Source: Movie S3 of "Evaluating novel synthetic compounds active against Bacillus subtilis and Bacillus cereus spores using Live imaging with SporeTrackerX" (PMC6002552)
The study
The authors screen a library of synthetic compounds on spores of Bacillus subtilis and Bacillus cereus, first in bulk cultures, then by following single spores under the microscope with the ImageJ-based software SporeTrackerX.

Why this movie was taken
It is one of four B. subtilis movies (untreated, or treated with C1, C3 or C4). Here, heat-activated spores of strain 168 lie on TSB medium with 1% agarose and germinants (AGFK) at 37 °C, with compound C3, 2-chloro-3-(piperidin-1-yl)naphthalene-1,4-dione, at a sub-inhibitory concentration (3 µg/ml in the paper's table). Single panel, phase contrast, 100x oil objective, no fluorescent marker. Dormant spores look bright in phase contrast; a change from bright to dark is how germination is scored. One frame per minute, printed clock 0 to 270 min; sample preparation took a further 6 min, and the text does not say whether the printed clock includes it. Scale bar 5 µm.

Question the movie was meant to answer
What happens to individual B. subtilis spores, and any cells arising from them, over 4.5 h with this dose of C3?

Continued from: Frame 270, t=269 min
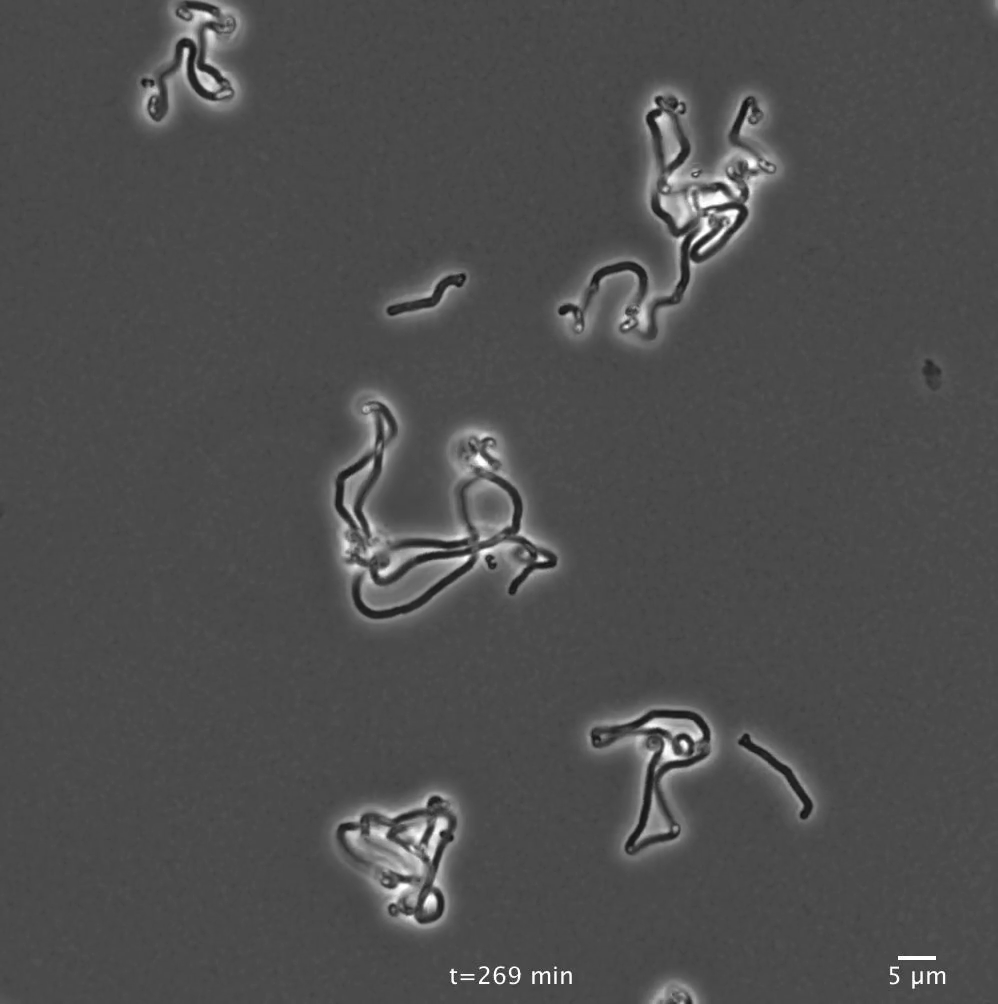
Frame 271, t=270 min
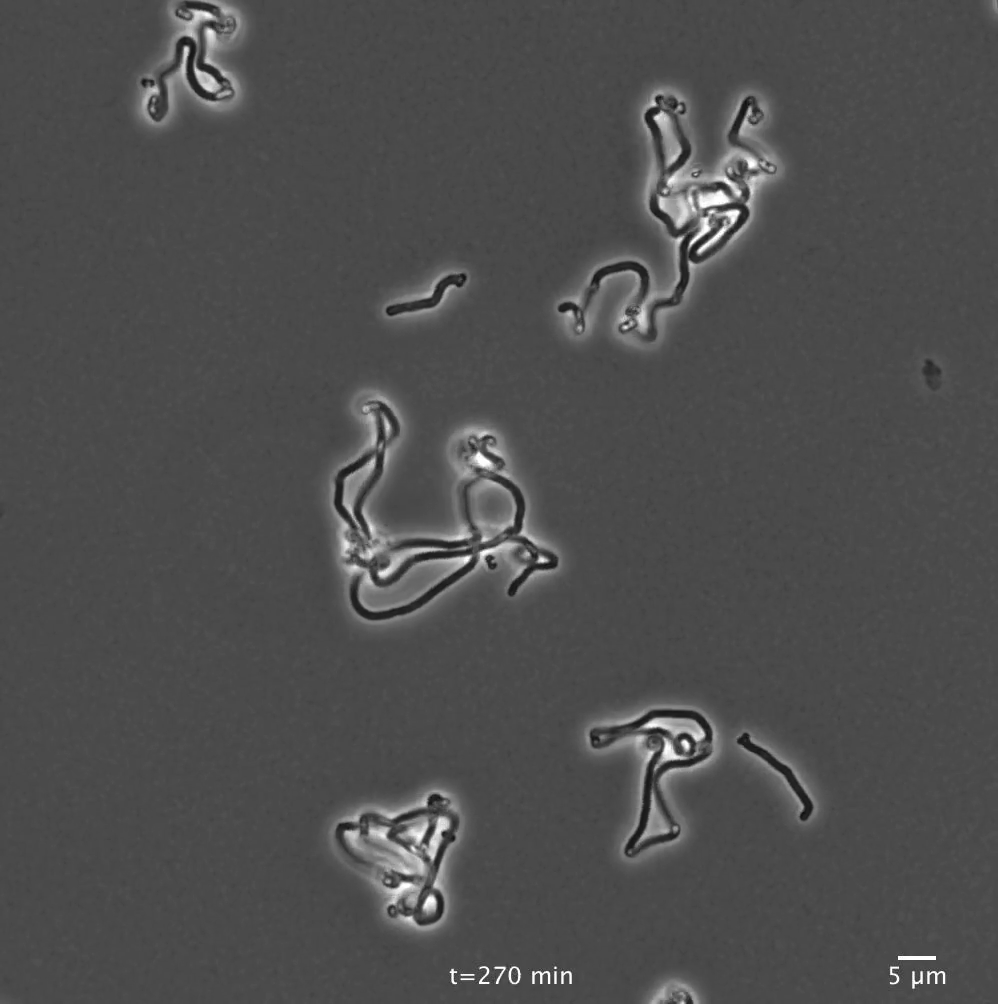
The vegetative cells show no change of stage in this final minute, with only slight growth-related movement. The leader's arch and lowest arm bow out by no more than about 0.3 µm, and the separate folded rod's far corner moves outward by a similar amount, close to the measurement limit. The leader's curled tip sharpens slightly more, which still fits living strands shifting in focus. The late cells should add only about 0.3 to 0.4 µm at their recent rate, too little to measure reliably here, so their near-stillness is not evidence of arrest.

The movie therefore ends with all eight lineages growing and none visibly lysed or arrested: at this dose of C3, every spore germinated and produced a growing cell. Compared with the study's untreated movie, outgrowth came later, growth was slower and daughters did not visibly come apart. The folds may still hide finished septa. In the study's C1-treated movie, one bent filament pales in a single arm exactly up to its bend while the other arm stays dark, as if a septum that phase contrast does not show sealed the two compartments at that hinge. Delayed daughter separation and inhibited septation therefore both remain possible here.

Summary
A dormant *B. subtilis* spore keeps its core dry and rich in Ca-DPA, which makes it phase-bright. Germinants trigger Ca-DPA release, cortex breakdown and core hydration, so the spore turns dark. Renewed metabolism then drives outgrowth from the coat and rod elongation (mechanism known from other work). Here all eight spores were bright at 0 min. Six darkened one by one within about 20 min, and the last two at 53 to 55 and 67 to 70 min, each switch taking only 1 to 4 min. The two largest began changing shape by 68 min. All six early germinators were in outgrowth by 119 min, with probable coat remnants at several cell bases. Two spores swelled and paled inside before breaking out of the coat within a single minute. By 192 min all eight were growing as rods. The early rods then doubled in length about every 25 to 35 min and folded into angular, looped filaments. The two late lineages reached only about 11.5 and 14.5 µm by 269 min but were still elongating, and none had visibly lysed or arrested by 270 min.

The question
At this dose of C3, all eight spores germinated, grew out and elongated through 4.5 h. Compare bright spores at 0 min, dark outgrowing cells at 119 min, rods at 217 min, and longer filaments at 253 and 270 min. There is no complete block of germination, outgrowth or elongation. The study's untreated movie shows what C3 probably changed. Germination looks little affected: twelve of thirteen untreated spores darkened within about 20 min, and one never did. Outgrowth comes later. Untreated cells reached a projected area of 5 µm² at about 80 to 130 min, most by 110 min, against about 115 to 155 min for the early germinators with C3 and 190 to 210 min for the late ones. Growth is slower. Going from 3.5 to 7 µm² took about 26 to 36 min untreated and 38 to 54 min with C3. Untreated filaments of about 30 µm showed clear gaps at 152 min, separated by 170 min and ended as rafts of short rods, while C3 lineages stayed as folded filaments without a proven separation. These are single fields with different preparation times (6 min with C3, 10 min untreated) and only eight C3 spores, so the direction of the effect is clearer than its size. Absent septa in phase contrast do not prove that division failed. On rich solid medium, long chains of undivided cells are known without any drug [PMC3607599].

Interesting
The two largest spores led outgrowth although they were not the quickest to lose their greyish interiors. In the untreated movie the four spores with the brightest remaining interiors, among the largest, were also first to grow out, so this is probably a property of spores rather than of C3. Larger spores might carry more ribosomes or stored protein, or have weaker coats. Confidence is moderate; correlate initial spore area with ripening time across many spores.

The late lineages were late mainly because they germinated late. From darkening to a projected area of 3.5 µm² they took about 107 and 129 min, inside or at the edge of the early range of about 76 to 128 min. A shared defect slowing both steps is therefore not needed. Confidence is moderate with two cases; paired lags from many spores would test it.

The cells folded into sharp, persistent angles and loops, the first bends appearing at roughly 6 to 11 µm in early and late lineages alike. Confidence is high that folding follows length but low for its cause: septal hinges in unseparated chains, or buckling filaments held by coat or agarose. In the C1-treated movie one bent filament paled in a single arm up to its bend, which favours a septum at such a hinge. Membrane dye or FtsZ-GFP would show septa; softer agarose would test confinement.

